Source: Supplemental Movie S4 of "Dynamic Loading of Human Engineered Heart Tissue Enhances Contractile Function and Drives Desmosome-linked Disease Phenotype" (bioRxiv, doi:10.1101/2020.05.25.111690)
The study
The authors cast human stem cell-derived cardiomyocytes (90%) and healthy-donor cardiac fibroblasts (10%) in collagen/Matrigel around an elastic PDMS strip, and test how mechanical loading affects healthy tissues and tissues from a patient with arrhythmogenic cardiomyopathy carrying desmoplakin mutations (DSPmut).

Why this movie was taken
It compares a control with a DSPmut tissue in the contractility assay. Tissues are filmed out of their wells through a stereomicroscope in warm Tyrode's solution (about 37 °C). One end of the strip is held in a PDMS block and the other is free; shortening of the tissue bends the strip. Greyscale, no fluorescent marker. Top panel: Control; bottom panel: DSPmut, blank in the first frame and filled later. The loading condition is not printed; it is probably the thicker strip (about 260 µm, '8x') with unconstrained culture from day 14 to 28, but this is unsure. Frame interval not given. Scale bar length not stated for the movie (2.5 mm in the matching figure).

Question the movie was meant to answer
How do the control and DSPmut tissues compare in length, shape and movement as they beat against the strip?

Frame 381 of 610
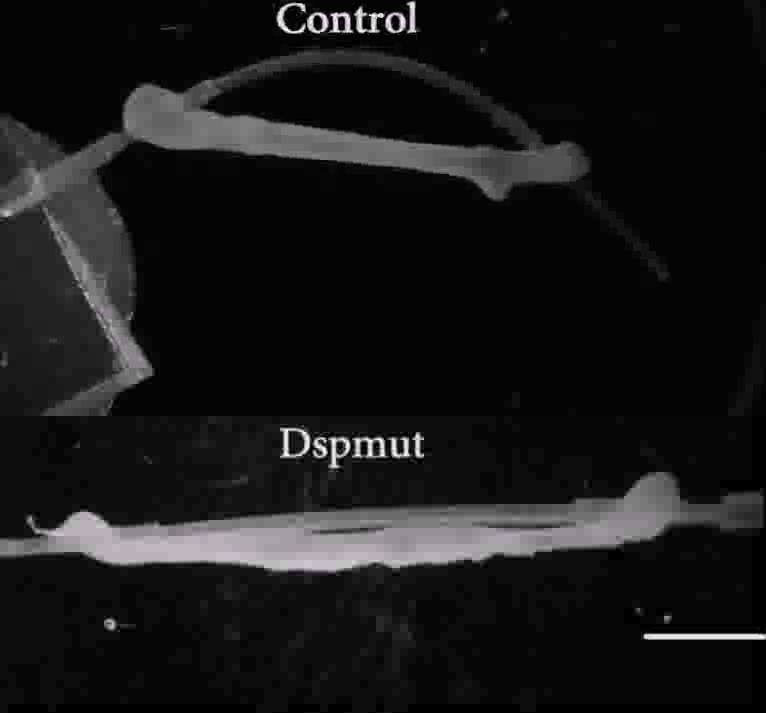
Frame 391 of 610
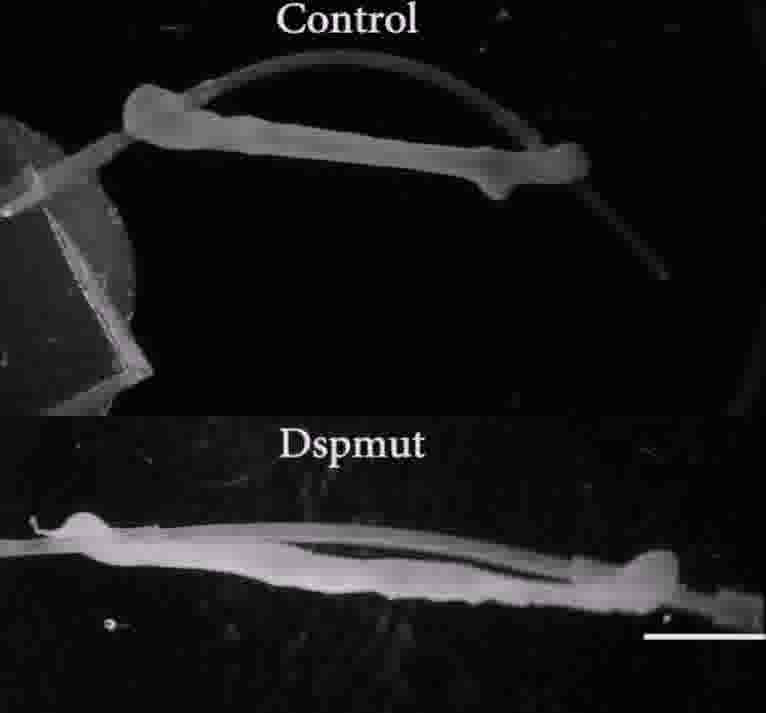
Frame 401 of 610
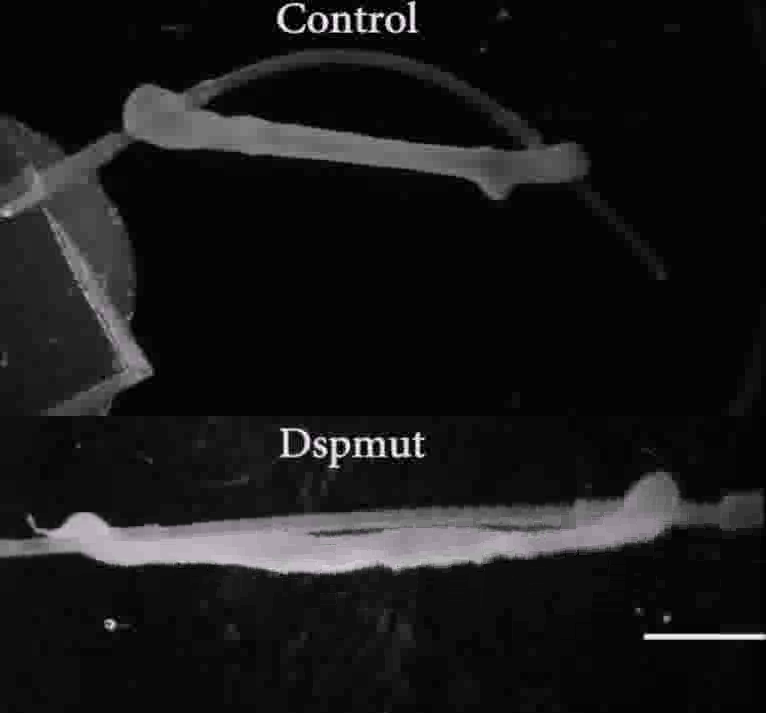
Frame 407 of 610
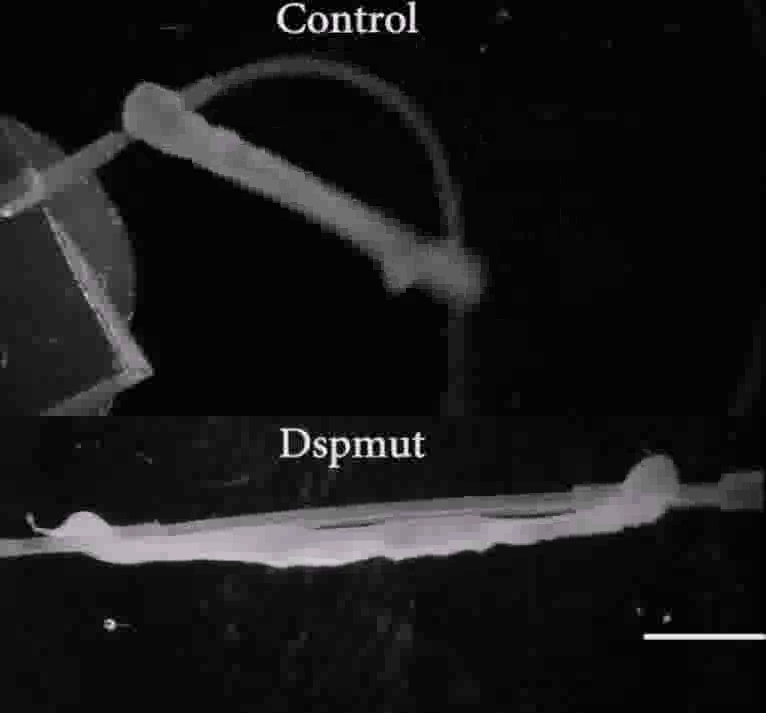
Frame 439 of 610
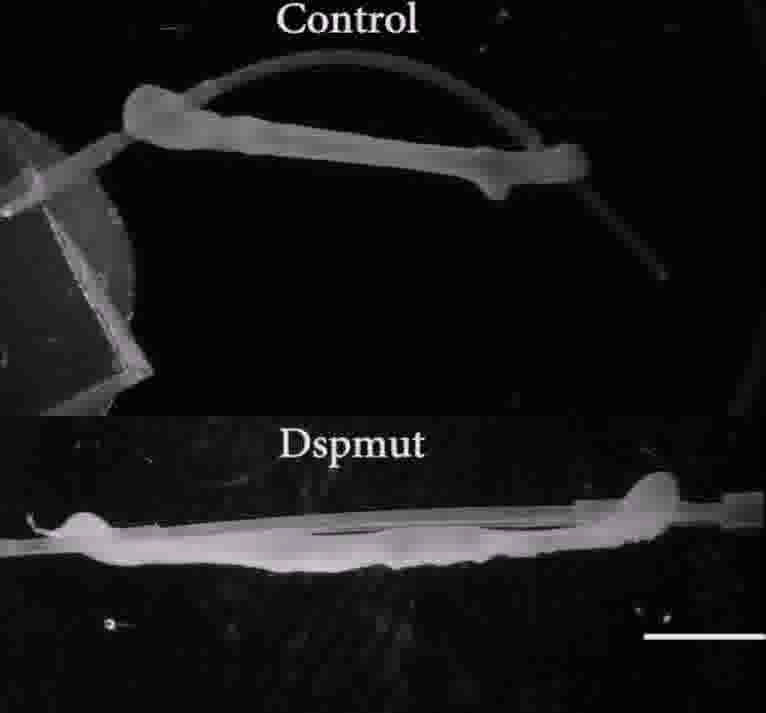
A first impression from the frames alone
The DSPmut twitch may develop force of the same order as control despite its small swing and near-zero shortening. Seen: the mutant strand runs beside a nearly straight strip, so its lever arm is small, yet each twitch rotates and bows the strip clearly while grip-to-grip length changes by less than 1%. Inference: a roughly threefold smaller change in strip curvature acts through a roughly threefold smaller lever arm, and below the buckling load even a small bend needs a sizeable force change. The mutant may therefore lack resting tension far more than active force. Control and mutant would sit on opposite sides of a mechanical threshold, so shape and shortening would exaggerate a graded difference in tension. The arithmetic is approximate and assumes equal strips.

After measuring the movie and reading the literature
Mutant heart strand barely moves but still pulls
In this one pair of lab-grown heart strands, the bending of the elastic strip suggests that the desmoplakin-mutant strand adds force per beat of the same order as the healthy one but rests at about a fifth of its tension, so its small movement may reflect slackness and poor leverage as much as weak contraction.

The movie pairs a healthy strand that swings widely with a mutant strand that hardly moves. The natural reading is weak contraction. The first reader proposed that the mutant may pull about as hard from a poor geometry. The direct tests (isometric force, stiffness of each strip, unloaded shape, a second mutant tissue) cannot be run here, so force remains inferred, for one tissue per group.

Seen. The mutant lies beside an almost straight strip. In 4 of 4 full beats its free end drops about 80 px and a slit opens, yet distances along the strip change by at most 0.4%. The strip's end angle goes from 0.095 to about 0.36 rad with an arm of 27-34 px. The control goes from 1.22 to about 2.1 rad with an arm of 70-95 px. The reader's two threefold differences are right.

Inferred force. Bending moment equals strand tension times lever arm, so tension over strip stiffness equals angle over enclosed area. In units of 1e-5 per square pixel the control goes from 4.6-4.9 to 5.7-6.5 over eight beats, the mutant from 0.89 to 2.74. Resting tension is about a fifth of control. Developed tension is 1.4-2.0 in the mutant and 1.04-1.65 in control.

Against this. On the authors' own simulated strips the measure reads about 15% high at small bends, and those simulations start above the mutant's range. With that correction extrapolated, the mutant/control ratio spans about 0.7-1.5. 'Same order' survives; 'at least as much' does not. Control developed force is a small difference of large numbers. The mutant's free end rings.

Why it could look weak (untested mechanism). The control has buckled its strip, so a modest tension rise produces a large swing. Below buckling, tension can rise severalfold while the ends approach by well under 1%; a beam calculation is compatible.

The paper. These are the 8x Dynamic tissues of Fig. 6A. For the group the authors report the reverse: diastolic stress up, twitch stress down. Their force comes from a length look-up that falls almost vertically near 12.6 mm, close to DSPmut lengths, with bench checks to 9.5 mm. There, length barely encodes force. I did not rerun their look-up, and could not view fig. S9.

Nearest other work: DSP-truncation tissues on posts with a smaller baseline deficit.

Verdict. The observation is confirmed. 'Comparable developed force, far less resting tension' is the best-supported reading of this pair; it is not proven and says nothing yet about DSPmut tissues in general. The mutant still does far less external shortening on either reading.

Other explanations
1. The mutant truly contracts weakly, as the paper says (twitch stress about 0.3 against 0.65 kPa; n=16 and 12, Fig. 6I). For: group data, low shortening, fewer desmosomes. Against: force comes from a length look-up that falls almost vertically from about 0.5 mN to zero near 12.6 mm (Fig. 1E), DSPmut length averages about 12 mm, and bench checks used 4.5, 7.5 and 9.5 mm. About 30% for this tissue; open for the group.
2. Unequal strips. For: stiffness not measured; strip length between thickness steps looks shorter in control by eye, which could be a scale or strip difference. Against: same 8x condition; the mutant strip looks thicker, which would raise its force. About 10%.
3. Inertia inflates the mutant peak. For: free-end ringing. Against: between-grip curvature peaks before displacement and hardly rings. Changes the peak by perhaps 5-20%; about 5% as main cause.
4. Out-of-plane tilt or compression. For: two-lane look of the mutant strip. Against: projection shrinks angle and arm alike; four beats agree within 2%. About 5%.
5. Strip not straight when unloaded. Assumed bends of -0.1 to +0.2 rad give mutant developed 1.2-2.3 (full-length and slit fits) and control 0.9-1.9, so 'same order' survives; but +0.1 rad would make mutant resting tension zero and -0.1 would double it.

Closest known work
Nearest: source preprint 10.1101/2020.05.25.111690 (opened). Same tissues and assay; opposite group conclusion from a length-based look-up.
PMC11213508 (opened in part): heterozygous DSP-truncation engineered heart tissues had less contractile deficit at baseline than null tissues and developed force deficits under strain. Same: relatively preserved force in DSP-mutant tissue. Differs: post-based format, other variants, no strip mechanics.
PMC12683227 (opened in part): tissue position on a pillar biases inferred force. Same: geometry corrupts read-out. Differs: posts, no buckling, no disease.
PMC8828557 (search opening only): plakophilin-2 deficiency lowers contractility in monolayers.
Left as new: for this pair, a curvature-and-arm force estimate that disagrees with the paper's group pattern, and the point that length barely encodes force near a straight strip. Buckling mechanics itself is textbook. Searches 26, 27, 28, 32, 33 and 36 found no such reanalysis; the journal version was not found.

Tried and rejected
An automatic polar trace of the control strip caught a background speck and truncated the right end; replaced by seeded tracing. Using the displacement peak was rejected because curvature peaks about 2 frames earlier and the end rings. Absolute mN not given: scale bar and strip width uncertain. A larger mutant cross-section was dropped: peak widths are equal. My first claim that the mutant develops 'at least as much' force was withdrawn after repeating the control over 8 beats and 12 fits and correcting for the bias seen in the finite-element movie: it is now 'same order'.

